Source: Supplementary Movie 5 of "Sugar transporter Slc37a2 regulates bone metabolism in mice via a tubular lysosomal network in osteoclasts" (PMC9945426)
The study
The authors examine the composition, form and behaviour of secretory lysosomes, the organelles that store bone-digesting enzymes in osteoclasts (large multinucleated bone-resorbing cells), and test the role of a membrane transporter, Slc37a2, in them.

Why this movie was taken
It views these compartments with vital dyes in osteoclasts not expressing tagged Slc37a2. Cells are grown from mouse bone marrow monocytes; genotype is not stated but presumably wild type. Live confocal imaging. Row A, on glass: LysoTracker (green, acidic compartments) and DQ-BSA (red, fluoresces when cut by cathepsins); overlap looks yellow; blue is unlabelled, probably a Hoechst nuclear stain. Row B, on bone: LysoTracker (red) and SiR-actin (shown green, F-actin). In each row the boxed area at left is enlarged at right. In B, labels mark the F-actin ring and, within a yellow dashed outline, the ruffled border (the membrane facing bone). Scale bars in enlargements 10 µm; frame interval not stated.

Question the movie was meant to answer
What do the dye-labelled compartments look like, how do they behave over time, and how are they arranged relative to the F-actin ring?

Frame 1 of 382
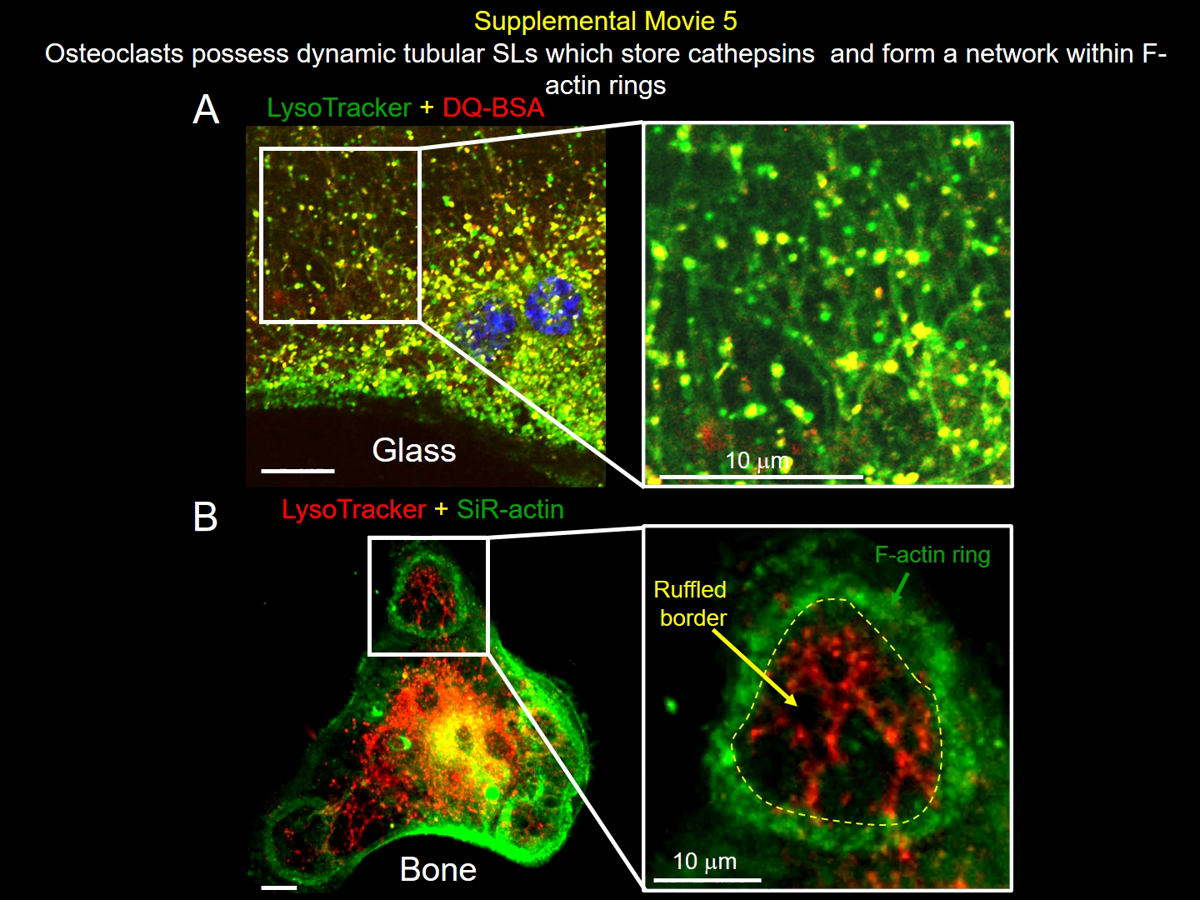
Osteoclasts dissolve bone by sealing a patch of it beneath a ring of F-actin and secreting acid and cathepsins across the ruffled border inside. From other work, secretory lysosomes supply this membrane: they store the proteases, are acidified by V-ATPases, travel on microtubules and fuse with the bone-facing membrane. The movie asks what shape these stores take, how they move, and how they sit relative to the ring.

On glass, the osteoclast holds a mixed population. Many round compartments, crowded around the two nuclei and sparser toward the periphery, carry both LysoTracker and cleaved DQ-BSA, so they are acidic and contain or have received proteolysed cargo. Between them run thin, micrometres-long LysoTracker-positive tubules, some seemingly joined to vesicles. DQ-BSA is faint or absent along most of them; perhaps they hold too little cargo to detect, or less of it is digested there.

On bone, the cell has assembled several actin rings, which suggests it is polarised for resorption at more than one site. Inside the enlarged ring, acidic compartments link into a branched, open meshwork that largely stops short of the F-actin, as expected if they are gathered at the ruffled border. One frame cannot show whether these links are continuous membrane, nor any movement or fusion.

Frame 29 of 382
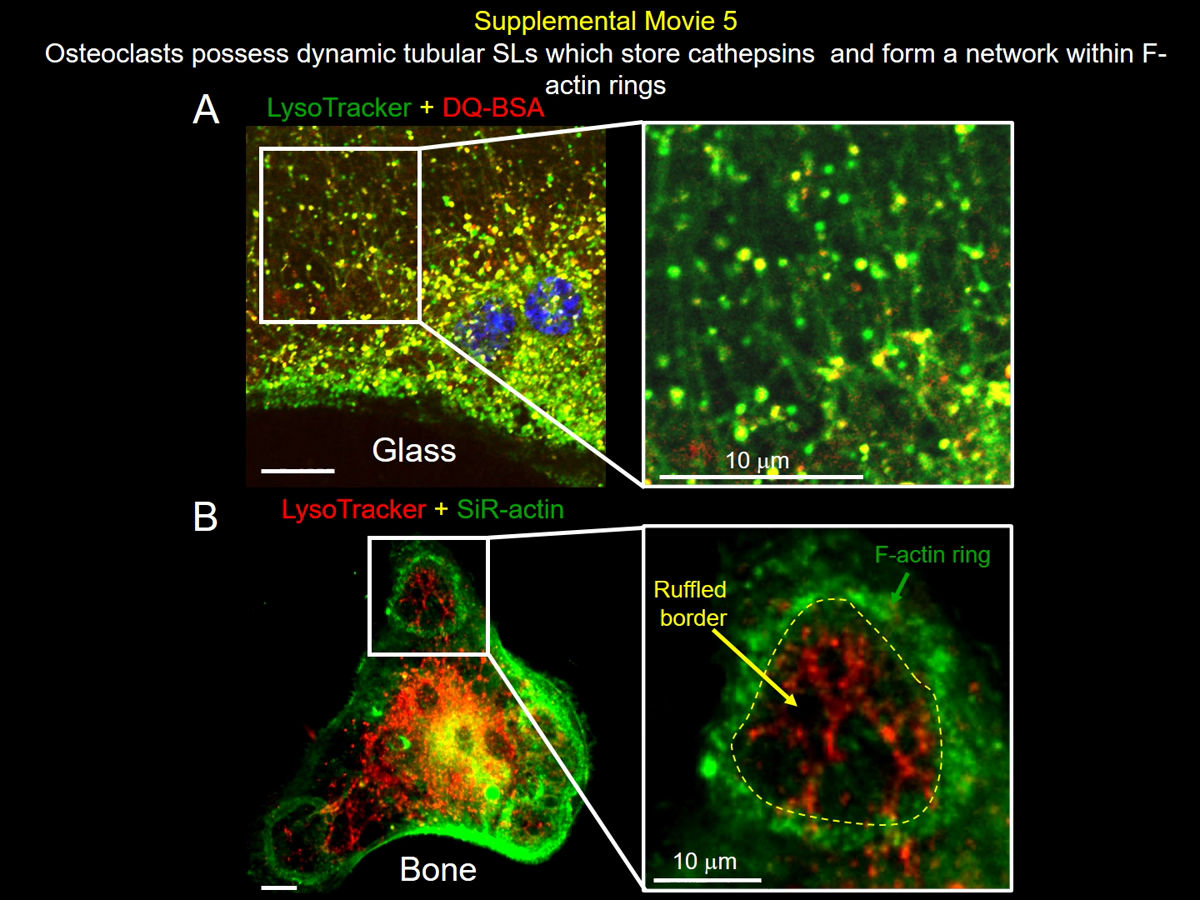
The osteoclast on glass is reshaping its acidic tubules while many peripheral round stores travel slowly together. The fine LysoTracker-positive tubules bend, shift and change course. A pair of vesicles in the peripheral cytoplasm moves 1–1.5 µm, most of its surroundings shift about 0.5–1 µm, and the dense cluster moves less, so part of the motion is probably cytoplasmic flow or shape change and not transport of single vesicles. Short rod-like compartments among the sparser vesicles disappear, and round ones cluster nearby; rounding up, fission or movement out of focus could each explain this. DQ-BSA weakens relative to LysoTracker in many peripheral vesicles, but bleaching is likelier than lost proteolysis.

On bone, the acidic meshwork keeps its main branches while side links thicken, thin or shift, so it remodels locally around a lasting framework. The F-actin ring keeps its position. An actin focus, at first set in the ring's outer margin, rounds up, brightens and ends about 1.5 µm farther out, so it may be a protrusion or a fragment as easily as part of the sealing zone. A second actin spot, separate from the cell, comes and goes beyond the cell edge. No fusion with the ruffled border is resolved.

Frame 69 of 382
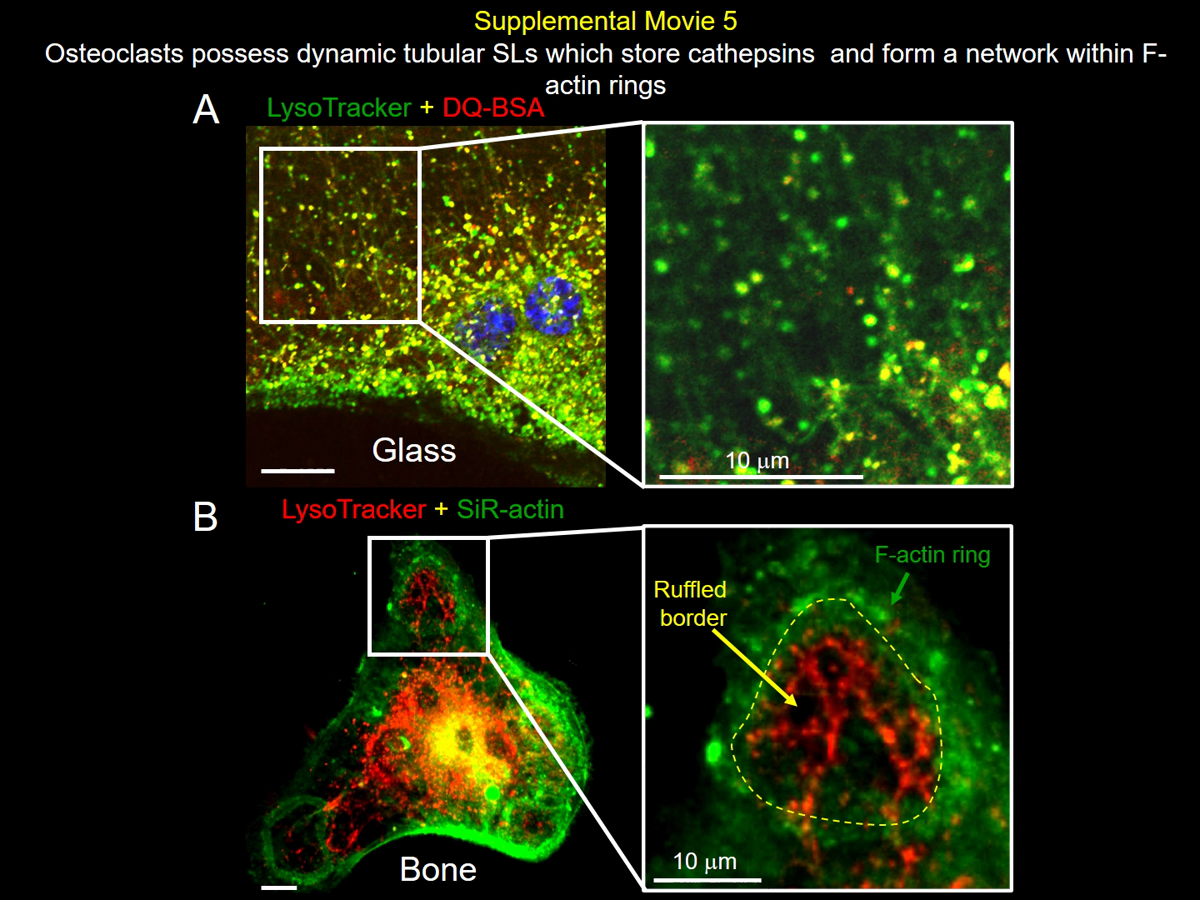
On glass, the osteoclast moves its round stores unevenly. One acidic vesicle creeps steadily, by roughly 2–3 µm, toward the vesicle-rich cytoplasm, and the peripheral pair drifts a further 1–1.5 µm, partly along with its surroundings, while vesicles in the dense cluster shift less. Local cytoplasmic flow plus some individual transport fits this better than drift of the whole cell. The long, roughly parallel tubules fade from view as finer, curved ones become clear beside the dense vesicle cluster; these may be drawn out by motors, although loss of focus or bleaching could hide the others.

On bone, the osteoclast begins to narrow the resorption site. The inner edge of the F-actin ring moves in by 1–1.5 µm on the side away from the cell body and on the flank with the bright focus, while the actin band facing the cell body fades, so the sealing zone is being remodelled, although a focal shift could add to this. The meshwork keeps its upper loop, and a small acidic vesicle appears inside it. Beaded acidic strands cross the fading margin on the cell-body side, a possible supply route, though no directed delivery is resolved. The actin focus jitters by 1–2 µm along the margin. In another ring of the same cell, the scattered acidic spots thin and partly return.

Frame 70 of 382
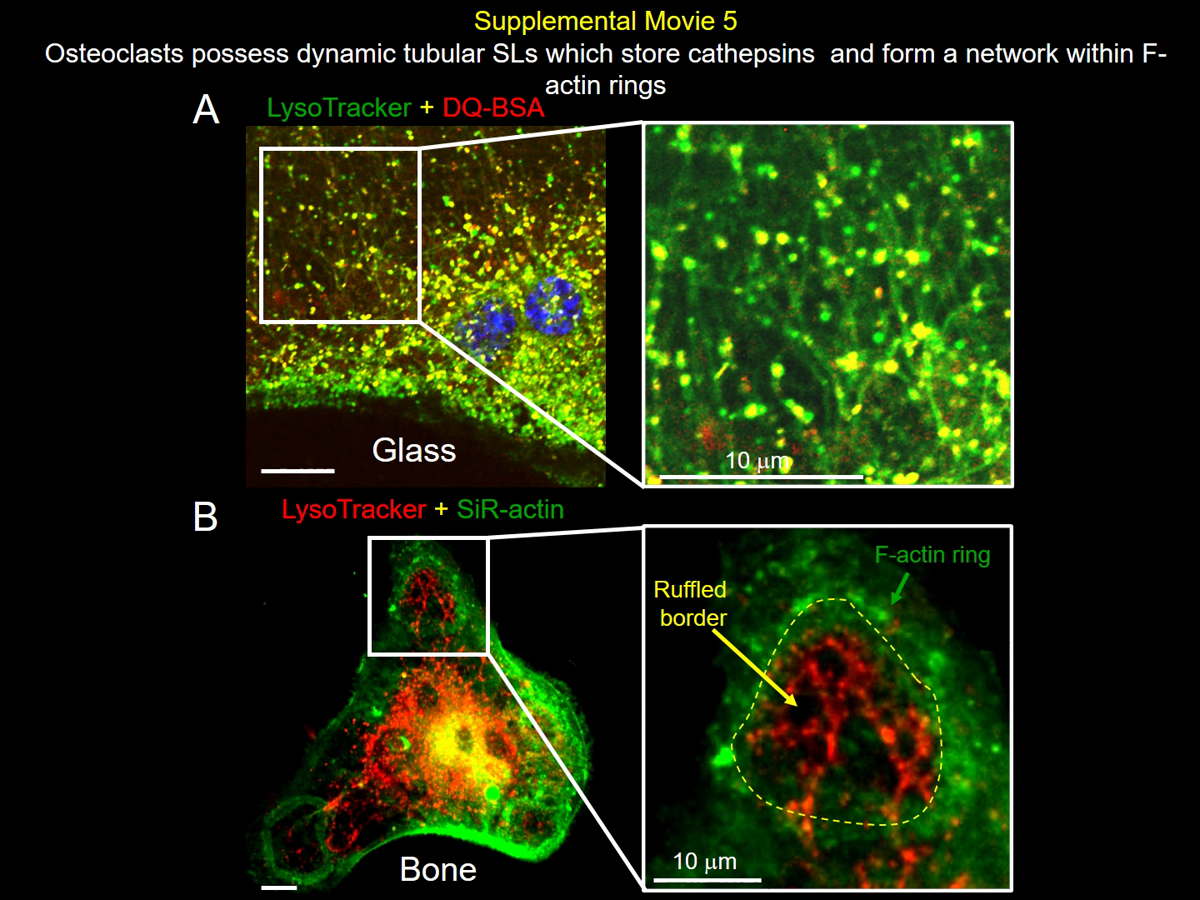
The osteoclast on glass did not rebuild its acidic system in a single step. The long tubules, the short rod-like compartments and the strong DQ-BSA signal all return together in the arrangement seen at the outset, so the glass sequence has almost certainly restarted, and nothing here counts as tubule regrowth or renewed proteolysis. The jump does set the end of the recording beside its beginning. By the end, the cell showed fewer distinct tubules and vesicles and less cleaved DQ-BSA in those that remained. Some of that reflects real rearrangement, but dimming and blurring together suggest bleaching and focus loss contributed, so it is not evidence that the cell consumed its stores.

On bone, the cell appears to continue without a reset. The acidic meshwork keeps its loop and branches inside the ring, while the bright actin focus at the outer margin changes shape and shifts slightly inward, consistent with local actin remodelling beside a stable sealing zone.

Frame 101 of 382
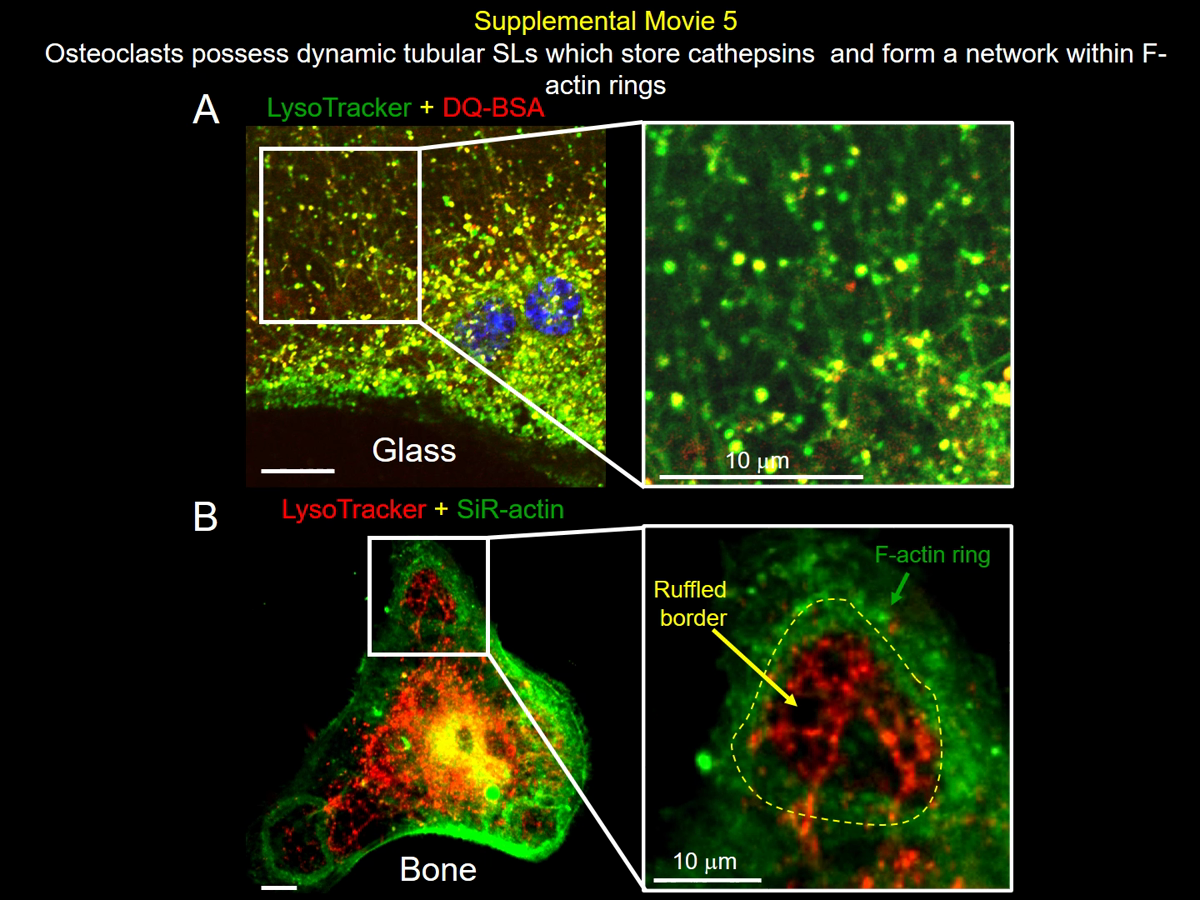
The osteoclast on bone keeps resculpting its acidic network while it redraws the edge of the resorption site. On the cell-body side, where the earlier actin band had faded, F-actin now builds up inside the old margin, so the sealing zone there is re-forming 2–3 µm farther in. The upper loop stays open around a clear centre about 2–3 µm wide, the central branch below it shortens, and cross-links fill the space beneath it. The beaded arm on the ring's inner side and the strand leading out toward the cell body both last. Some links are therefore labile and others durable, perhaps because the durable ones lie along stable microtubules, although membrane continuity and fusion remain unresolved.

The actin focus compacts into a round spot and, jittering, ends about 2 µm farther outward, apart from the ring. In human osteoclasts on bone, sealing-zone actin cores stay put for at least 30 minutes [PMC9255968], so a retracting protrusion or shed fragment is likelier than a podosome.

The glass sequence is replaying, so it is not independent evidence. It does show the short rods giving way to round compartments in the same area while a neighbouring vesicle stays sharp, which favours rounding or fission over general focus loss.

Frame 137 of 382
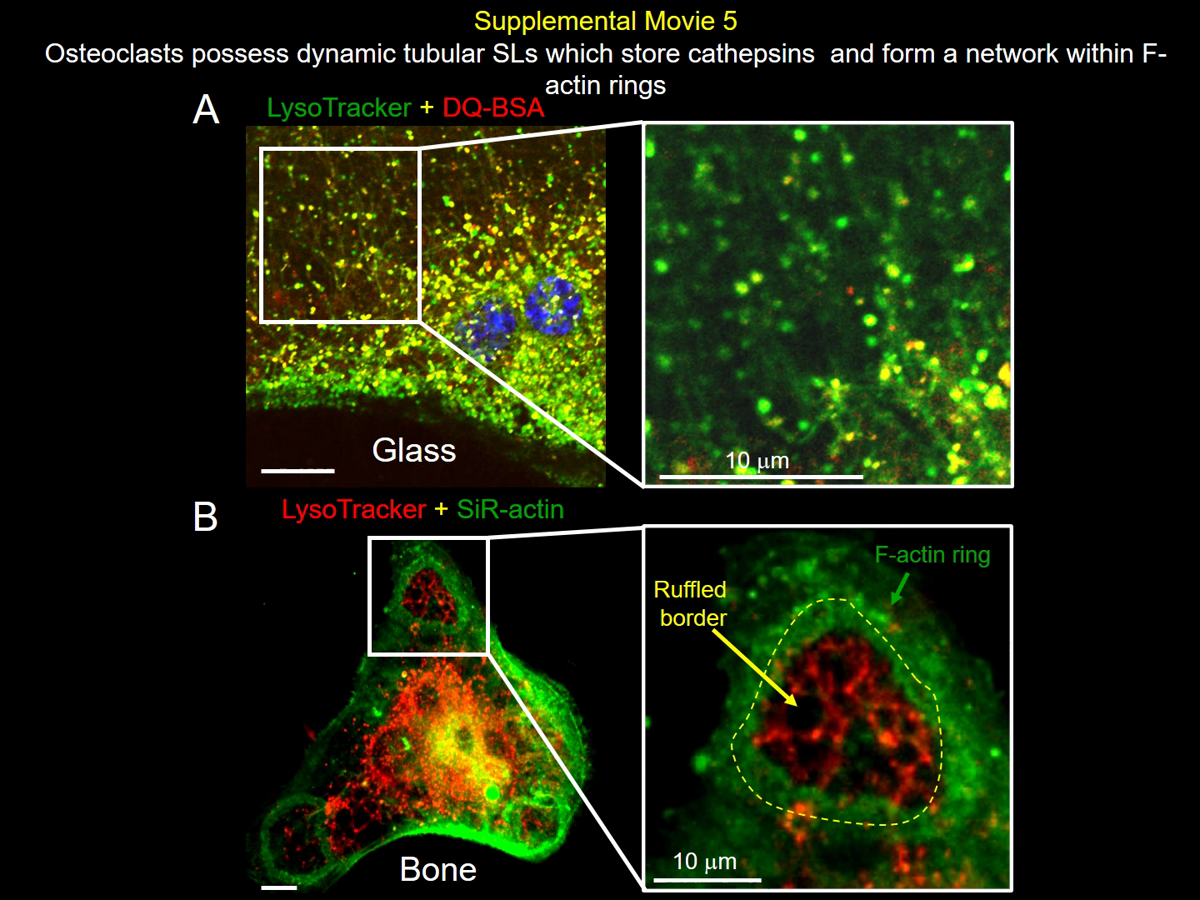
The osteoclast on bone now spreads its acidic network across more of a smaller resorption site while loosening its link to the cell body. Progressively, new LysoTracker-positive cross-links subdivide the gap between the central branches and the arm along the ring's inner side, turning an open fork into several smaller loops, with one round acid-poor gap about 3 µm wide left clear. Sprouting and joining of tubules would do this, and could distribute stores more evenly over the ruffled border. Meanwhile the strand leading out toward the cell body shrinks to a detached cluster, so I was wrong to count it among the durable links. A continuous F-actin band has now formed on that side, about 2–3 µm inside the original one. The sealing zone has probably closed there and cut the strand, though a focal shift toward the bone could produce part of both effects.

The actin focus hops between about 2 µm out and the ring's edge, then dims. A second spot is visible farther out at the same times, so these are two objects. Neither behaves like an anchored podosome; protrusions or fragments fit better.

The glass replay has reached roughly where it ended before and adds no new event.

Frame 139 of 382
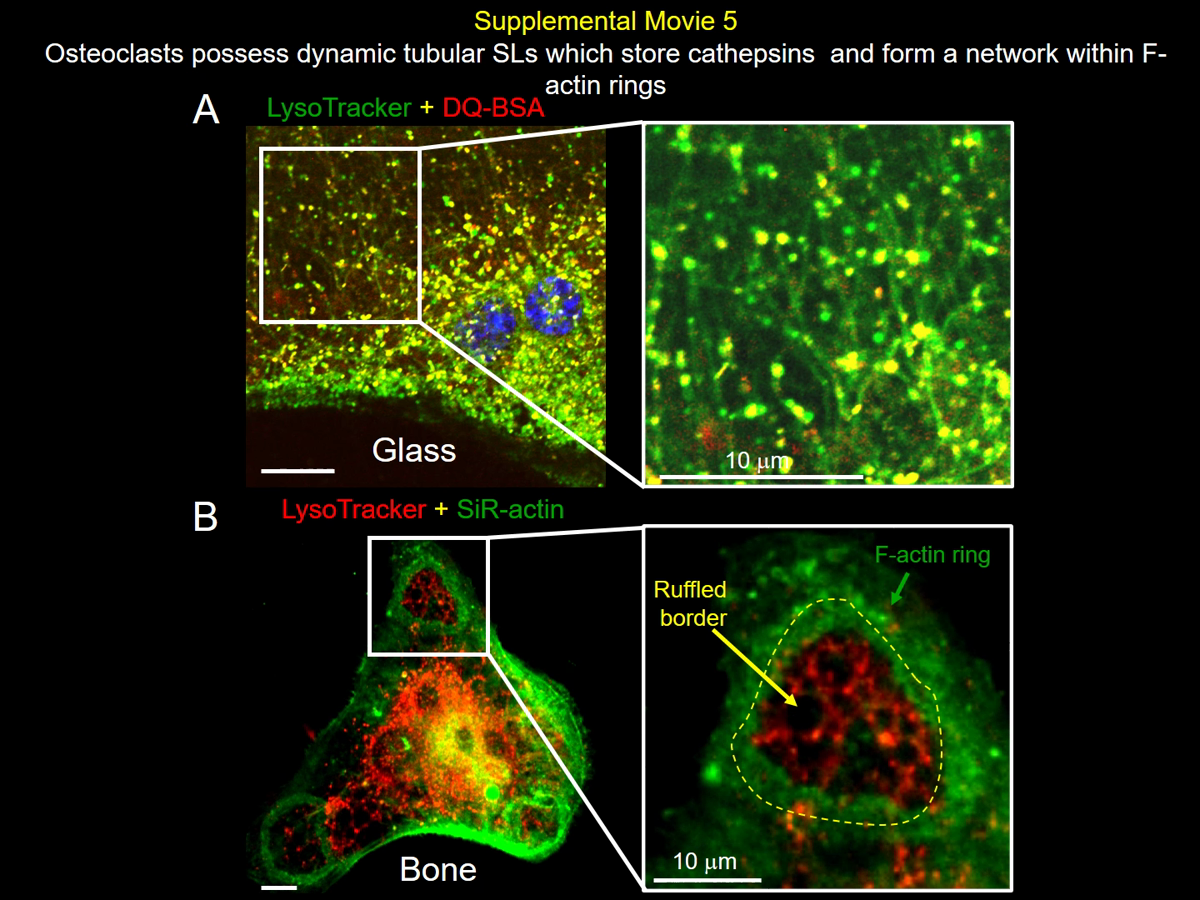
The osteoclast on glass has not rebuilt its tubules or regained proteolytic activity. The long LysoTracker-positive tubules, the short rods and the strong DQ-BSA signal reappear together within two frames, in the arrangement already seen at the first restart. The recording is therefore beginning a third pass, and the contrast with its last frames repeats the earlier comparison without adding independent evidence.

On bone, the acidic network changes little inside a steady F-actin ring. The upper loop and the round acid-poor gap both persist, and only beads along the fine links shift, as expected from local tubule motion over so short a step. The cluster on the cell-body side remains separate from the network, so no renewed supply route is evident.

The actin focus outside the ring is bright again and lies roughly 1 µm closer to it, so its dimming was not disassembly. A mobile protrusion or fragment that moves in and out of focus fits.

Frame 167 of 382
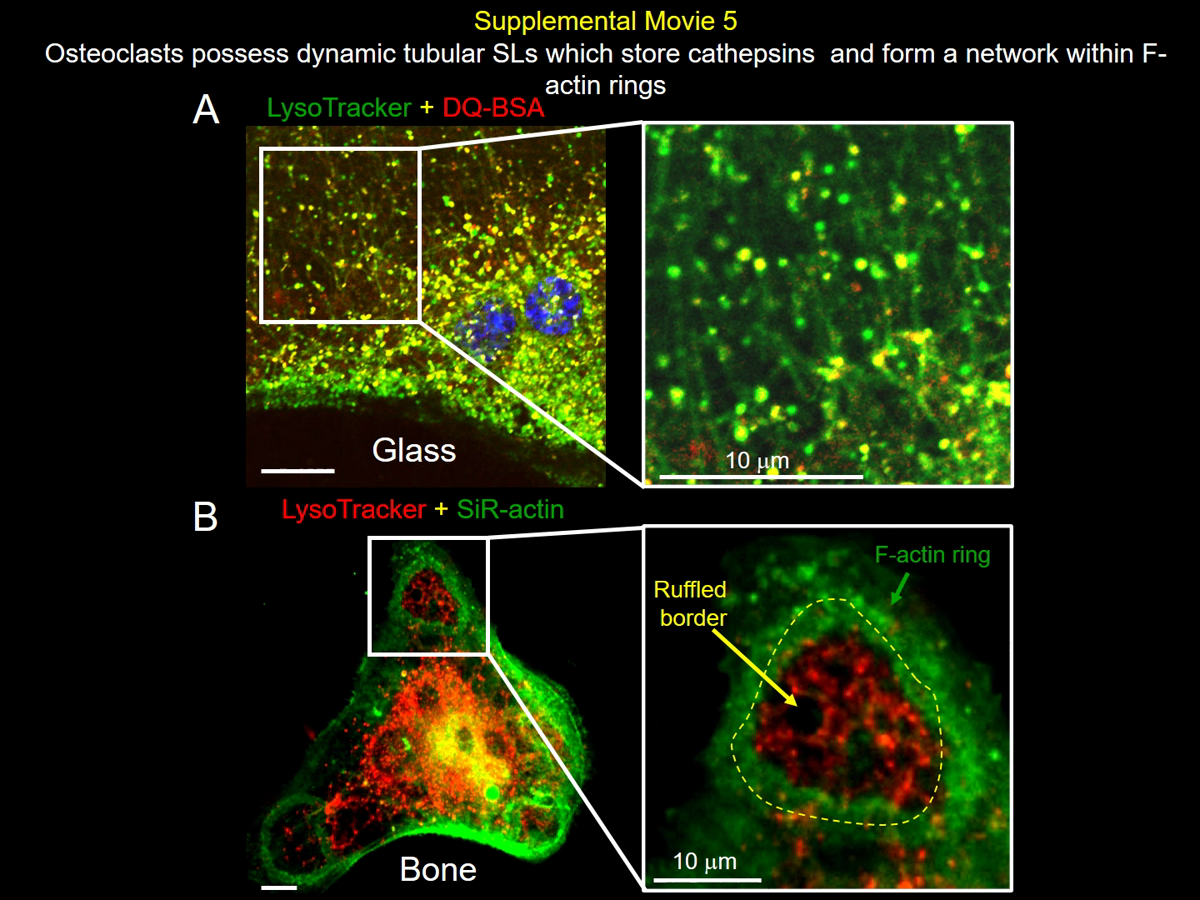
The osteoclast on bone keeps rearranging its acidic network without moving the resorption site. The strands look finer, more beaded and more closely packed by the end, and the former fork is now largely filled. The upper loop keeps its clear centre, and beside it a smoothly rounded LysoTracker-poor gap about 3.5 µm wide persists. A round, lasting gap amid changing links suggests tubules are routed around an obstacle, such as a vacuole, or a membrane domain, though fission, fusion and slight refocusing cannot be separated here. On the cell-body side, the separate acidic cluster breaks into weaker scattered spots, with no visible transfer into the ring.

The F-actin ring, having narrowed earlier, now holds steady. The actin focus slides about 3 µm along the ring's outer margin toward the cell body while it dims, and is gone well before the end. The second spot, several micrometres farther out, is visible at the same time and then leaves, so the two were separate objects; the outer one is probably a loose fragment.

The glass replay repeats the known sequence: short rods fade as round compartments gather nearby, and the vesicle pair again drifts 1–1.5 µm.

